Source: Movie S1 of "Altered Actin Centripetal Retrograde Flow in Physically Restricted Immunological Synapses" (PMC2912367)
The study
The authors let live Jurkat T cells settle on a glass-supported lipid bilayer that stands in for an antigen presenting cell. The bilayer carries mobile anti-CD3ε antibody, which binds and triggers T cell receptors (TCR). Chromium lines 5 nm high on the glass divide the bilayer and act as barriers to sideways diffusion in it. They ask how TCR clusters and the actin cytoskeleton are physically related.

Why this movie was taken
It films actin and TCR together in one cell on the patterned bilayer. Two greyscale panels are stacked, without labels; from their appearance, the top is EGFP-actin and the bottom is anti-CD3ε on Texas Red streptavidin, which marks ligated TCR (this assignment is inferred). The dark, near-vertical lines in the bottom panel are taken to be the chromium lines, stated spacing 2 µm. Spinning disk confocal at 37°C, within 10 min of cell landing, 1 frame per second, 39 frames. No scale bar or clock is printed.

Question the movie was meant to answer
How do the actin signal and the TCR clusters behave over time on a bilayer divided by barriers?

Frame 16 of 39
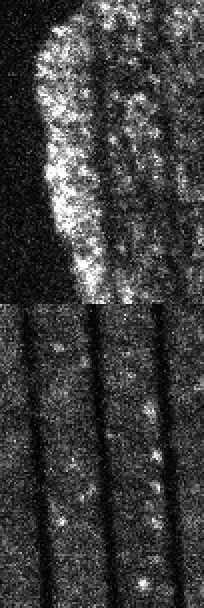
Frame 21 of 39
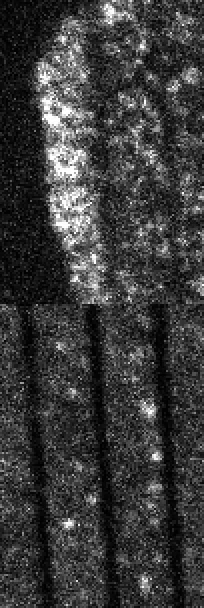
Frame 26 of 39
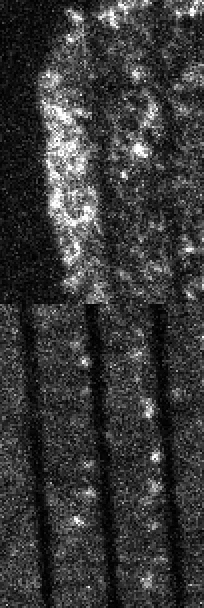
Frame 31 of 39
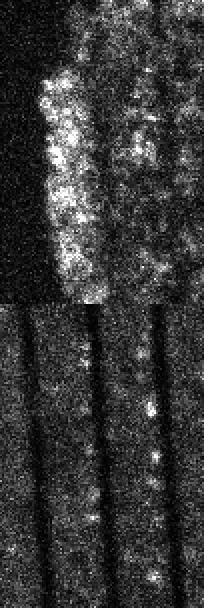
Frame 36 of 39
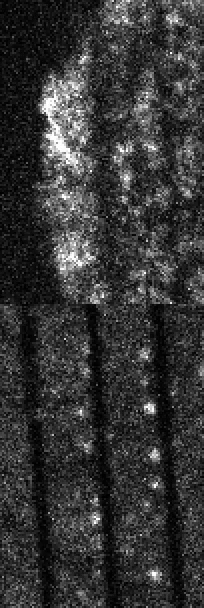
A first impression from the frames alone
A cup or ring of actin appears around the stalled TCR cluster, moves inward with it, and lingers where it is trapped. Seen: around frames 22-26 the EGFP-actin near the stalled bright cluster forms a U or partial ring about 1 µm across with a dim centre. By eye, the cluster maps to the inner side of its lower wall. In frames 26-30 the lower arc and the cluster move inward together by about 0.4-0.5 µm. An actin focus stays near the trapped cluster until about frame 34, then disperses. The notes matched later foci to no TCR cluster and called the return of grip unexplained. Inference: a local actin structure may engage the cluster and carry it, then turn over or slip off once the barrier holds the cluster. Alternatives are chance texture moving at the flow speed, or actin displaced around a close-contact spot.

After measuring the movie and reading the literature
Actin cup at one TCR cluster, likely chance
In one T cell a brief cup of bright actin lies beside one of the tracked receptor clusters, but it is not clearly stronger or longer-lived than other texture in the flowing actin, and averaging tracked clusters shows no ring.

A T cell carries its receptor clusters inward with flowing actin. The first reader saw a cup of actin at a stalled cluster, moving with it and lingering where a barrier trapped it.

Missing or adverse tests come first. My ring test is weak: rings injected at 80% contrast were found in only 20 of 31 places. A test of whether the pattern is carried, with identical paths and frames for the nulls, does not separate the readings. Drug or gene perturbation is unavailable. Grip and force are therefore untested.

What is seen: at 1 cluster in 1 cell, cluster-centred averages show a U in frames 22-26, an arc in 26-30, a bar in 30-34 and nothing in 35-39 (raw views). Channels align across the chromium lines to about one native pixel; alignment along them is unknown.

Evidence for chance texture: ring contrast as large arose in 14% and 39% of shifted trajectories. The cluster's inward speed, 1.3 px/s, is close to actin flow elsewhere, 1-1.5 px/s, so texture would accompany it anyway. Averages over 26 track segments show no ring. The late focus could be the tail of an actin band flowing past.

Evidence against chance: a U score built after seeing the cup reached p = 0.016 and 0.048. Actin on the cluster in frames 30-34 exceeded all 18 same-frame comparison heights, and frames 23-27 persisted better than 95% of nulls, although later intervals were ordinary. Two of three groups of segments have slightly more actin at the cluster, p = 0.03 each. Movie S2's single cluster has a dim centre in 3 of 7 windows and not in 4, two of them reversed. These were uncorrected, overlapping or chosen by eye. They weaken my first view, and I withdraw the claim that the pattern decorrelates unusually, which came from an unfair null.

The paper's figures, opened in checks, report clusters following actin and actin slowing over trapped clusters, but no cup. The nearest paper opened describes actin foci at clusters in primary T cells and did not detect them in Jurkat. If real, a cup timed to restart and trapping would be new, but it rests on 1 cluster.

Verdict: the cup is visible; its meaning cannot be settled. Chance texture is the leading reading (about 60%), weak actin enrichment at clusters next (25%), and a dedicated gripping cup unlikely (8%). 'Not real' here means that a cluster-linked structure is not established.

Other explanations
1) Weak enrichment of actin at TCR clusters in this cell, through friction or riding where actin is thick; about 25%. For: centre actin 1.14 against 0.99 +/- 0.08 in 6 moving segments (p = 0.03) and 1.01 against 0.92 +/- 0.045 in 12 second-corridor segments (p = 0.03); the bar in 30-34. Against: p = 0.09 in 8 trapped outer segments; single values 0.7-1.66; no correction for testing.
2) A dedicated cup that engages, carries and releases the cluster (first reader); about 8%. For: U in 22-26, persistence 23-27, bar in 30-34, loss after. Against: 1 cluster only, no ring in the 26-segment average, no later persistence beyond null. Force and grip are untested.
3) Actin displaced around a close-contact spot; about 6%. For: dim centre in 3 of 7 windows of Movie S2. Against: in S1 the cluster lies on the inner side of the wall, averaged centres are bright, and S2 reverses in frames 6-9.
4) Artefact (misregistration, bleed-through, chromium optics); about 1%. Lines register across; misregistration along them is untested.

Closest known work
PMC4355629 (opened by passages), nearest: WASP-dependent actin foci at TCR microclusters in primary T cells. Same: local actin at clusters. Differs: foci rather than cups, and not detected in Jurkat (9% of TCR colocalised, random), on bilayers that also carried ICAM1.
PMC2912367 (source, opened): clusters follow flow and slow it when trapped. Differs: no cup.
PMC6624021 (opened by passages): Nck/WASP clutch couples LAT condensates to actin. Differs: the passages read describe no local cup.
PMC12936205 (opened by passages): outward actin waves carry clusters in primary T cells, missing in Jurkat. Bears on the early outward drift only.
PMC4923147 (not opened): review of microclusters and the microsynapse.
Left as new if real: a cup in Jurkat timed to restart and trapping, seen at 1 cluster.

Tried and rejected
Shifted-trajectory nulls, ring and U scores, injected rings, image-correlation flow, kymographs, averages over tracked clusters, fixed-path persistence, Movie S2 with random-position nulls. Rejected: frame repeats or saturation as cause; a strong ring as a general feature. Withdrawn: my earlier claims that the pattern decorrelates more than other patches, and that Movie S2 shows no dim centre.

